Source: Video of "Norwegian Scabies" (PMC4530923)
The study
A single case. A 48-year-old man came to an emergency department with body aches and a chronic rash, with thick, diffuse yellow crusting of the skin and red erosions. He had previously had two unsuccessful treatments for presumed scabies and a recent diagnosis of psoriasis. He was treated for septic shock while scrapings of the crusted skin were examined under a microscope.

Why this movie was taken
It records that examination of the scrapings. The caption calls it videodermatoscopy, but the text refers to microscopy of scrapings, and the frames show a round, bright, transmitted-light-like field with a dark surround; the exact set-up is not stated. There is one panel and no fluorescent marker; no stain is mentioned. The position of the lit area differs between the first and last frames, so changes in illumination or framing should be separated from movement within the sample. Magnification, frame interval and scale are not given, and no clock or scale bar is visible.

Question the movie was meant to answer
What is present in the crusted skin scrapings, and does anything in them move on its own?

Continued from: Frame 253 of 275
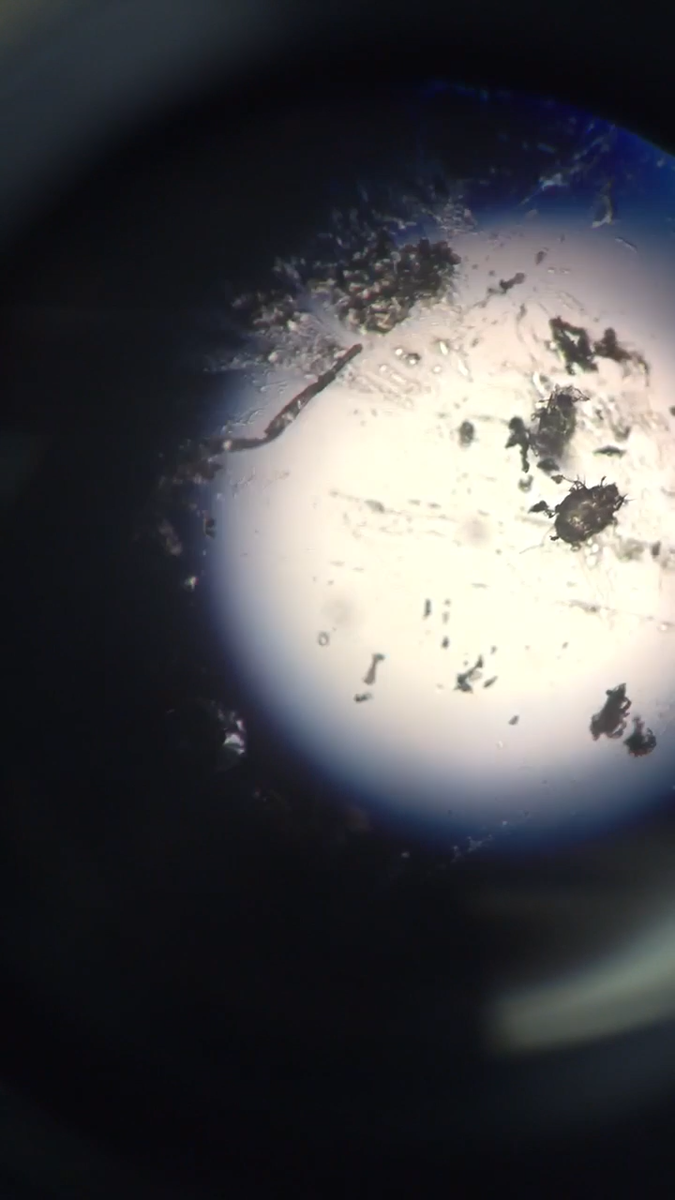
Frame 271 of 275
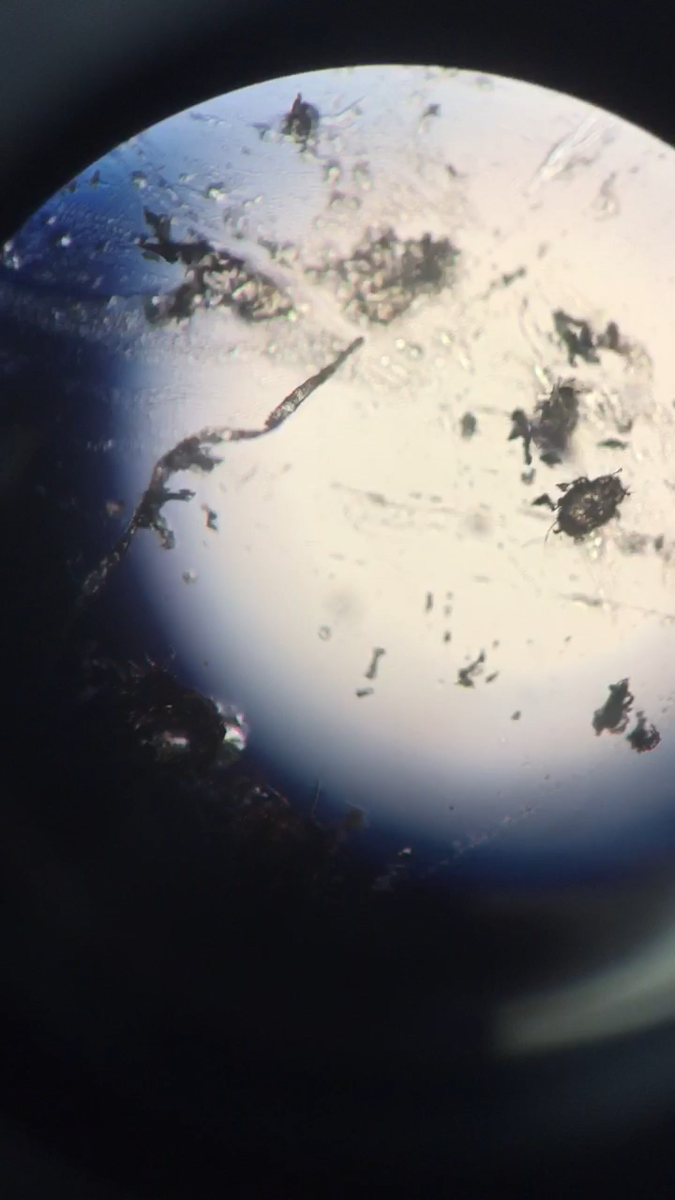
The small mite completes its forward reach. The front leg swings down from upright to lie along the narrow end, its knobbed tip beyond the body, while the second leg sinks, carrying its dark flake down toward the body by about a fifth of the mite's length. Most of this happens while the flakes and the body edge are still sharp, before the late softening, so focus does not account for it. The rear bristle starts to swing out again from beside the body. The body, neighbour and flakes keep their places. The front leg has now gone forward, back and forward again, so these are repeated, reversing strokes: the mite is alive, though it gets nowhere.

The neighbour's bristled end keeps its form until the late softening and shows no movement of its own. The strand with its side pieces, the second granular heap and the compact spiked body beyond it reappear where they lay before, and the large mites are only partly relit, with no sign of having crawled.

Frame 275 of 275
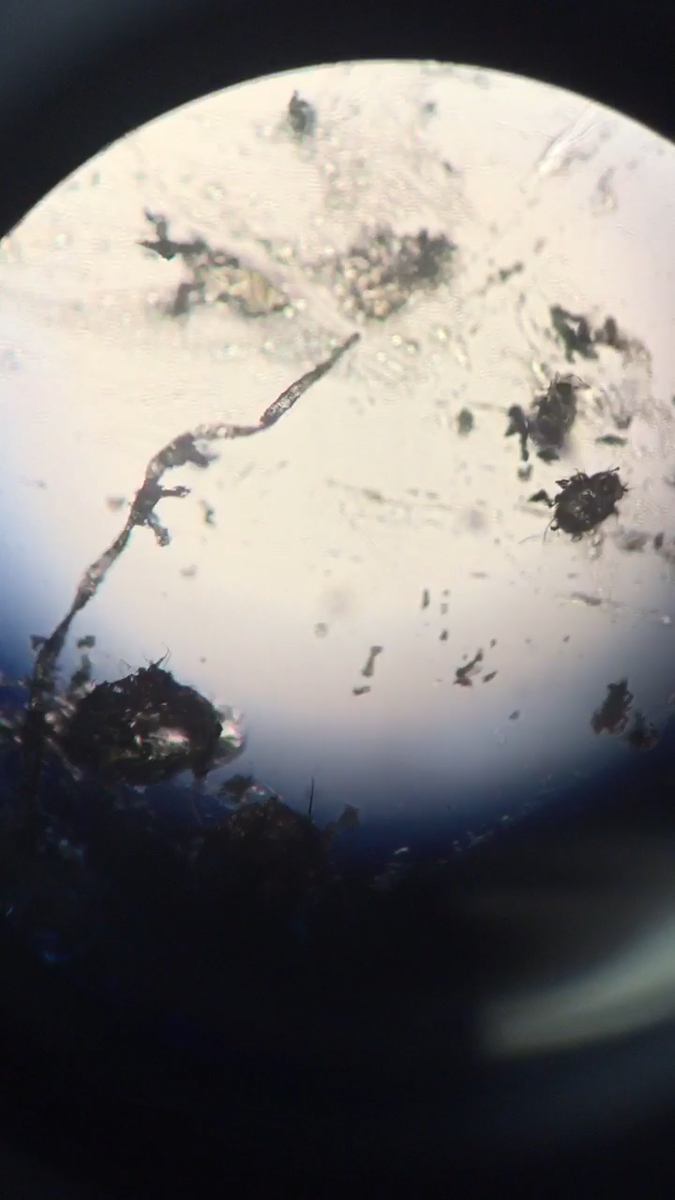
The small mite ends the film alive and still in place. Over these last few frames its front leg stays stretched toward the narrow end, close to its posture at the start, and the second leg with its dark flake barely shifts. The rear bristle stands out darker and hangs steeply beside the body, partly because the focus now favours it. Its body, its neighbour, the strand and the flakes share only a slight drift.

As the granular heaps soften, the neighbour's dark oval body and bristled end can still be made out, favouring a second mite, though it has not moved at any point. The upper large mite is uncovered in place, domed and bristled, and the lower one keeps its upright bristle; neither has stirred visibly, so they could be dead, resting or held. The strand reaches debris beside the upper one without bending, consistent with inert keratin.

Several probable mites in one scraping would fit crusted scabies, where poor immune control lets them multiply. At least one of them is living, so the infestation was active when the crust was taken, consistent with the two earlier treatments having failed.

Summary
The scraping is shed stratum corneum holding one living mite and probably several more. In scabies generally, females tunnel and lay eggs in this layer; if immune control fails, mites multiply and keratin piles into crust. From frame 1, a small oval mite with stubby legs lies beside a probable second mite, and its legs move through most of the film. On the flank facing the neighbour, its front leg reaches forward (frame 1), swings back and gathers with the second leg (frames 15–59), reaches forward again (about 139–160), folds back (181–213) and returns forward (240–271). The second leg carries a stuck dark flake through an arc about a third of the mite's length (frames 1–93), hides it, and brings it back (217–275). The long rear bristle is drawn in (frames 1–15), swept outward (107–131), swung steep (152–213) and drawn in again (213–234). The body does not advance. By frames 59–63, light reaches two larger, bristled bodies, also probably mites. These, the neighbour, granular heaps, flakes and strand show no clear movement of their own.

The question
The movie answers both parts. It shows keratin debris with a mite whose rounded body, stubby stalked legs and bristles fit *Sarcoptes* (frames 1, 23, 240, 253). Its neighbour and the two large bodies are probably mites (frames 63, 107, 253). No egg is certain, and species cannot be confirmed at this resolution. The small mite does move on its own: its legs make repeated, reversing strokes while debris beside it stays fixed, and some strokes occur in sharp focus (frames 1–46, 240–267). Shifting light and focus alter its appearance but do not explain these strokes. So at least one mite is alive; for the others, life is unproven.

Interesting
1. The living mite strokes its legs without going anywhere (frames 1–271). Burrowing *Sarcoptes* use a tortoise-like, swimming motion of the two front leg pairs (PMC10909795), so this may be a locomotor effort with no grip in fluid or crust. Confidence is high that the legs move, moderate that they lack grip. Timed, fixed-focus filming on glass and in keratin could compare stroke rates and progress.

2. The large probable mites are nearly twice the small one's length (frames 59–78). Females are 0.30–0.45 mm long, males 0.21–0.28 mm and larvae about 0.20 mm (PMC10909795), so females beside males or immature stages, and so breeding in the crust, would fit. Confidence in the size difference is high; in the stages, low. Calibrated, higher-power images could count legs (larvae have six, later stages eight).

3. Only the small mite moves; its neighbour and the large bodies stay still (frames 59–92, 149–181). They may be dead, resting or embedded, perhaps some killed by the earlier treatments while others survived. Confidence is low. Gentle warming or touch would separate resting from dead mites, and repeat scrapings after treatment would show whether living ones persist.

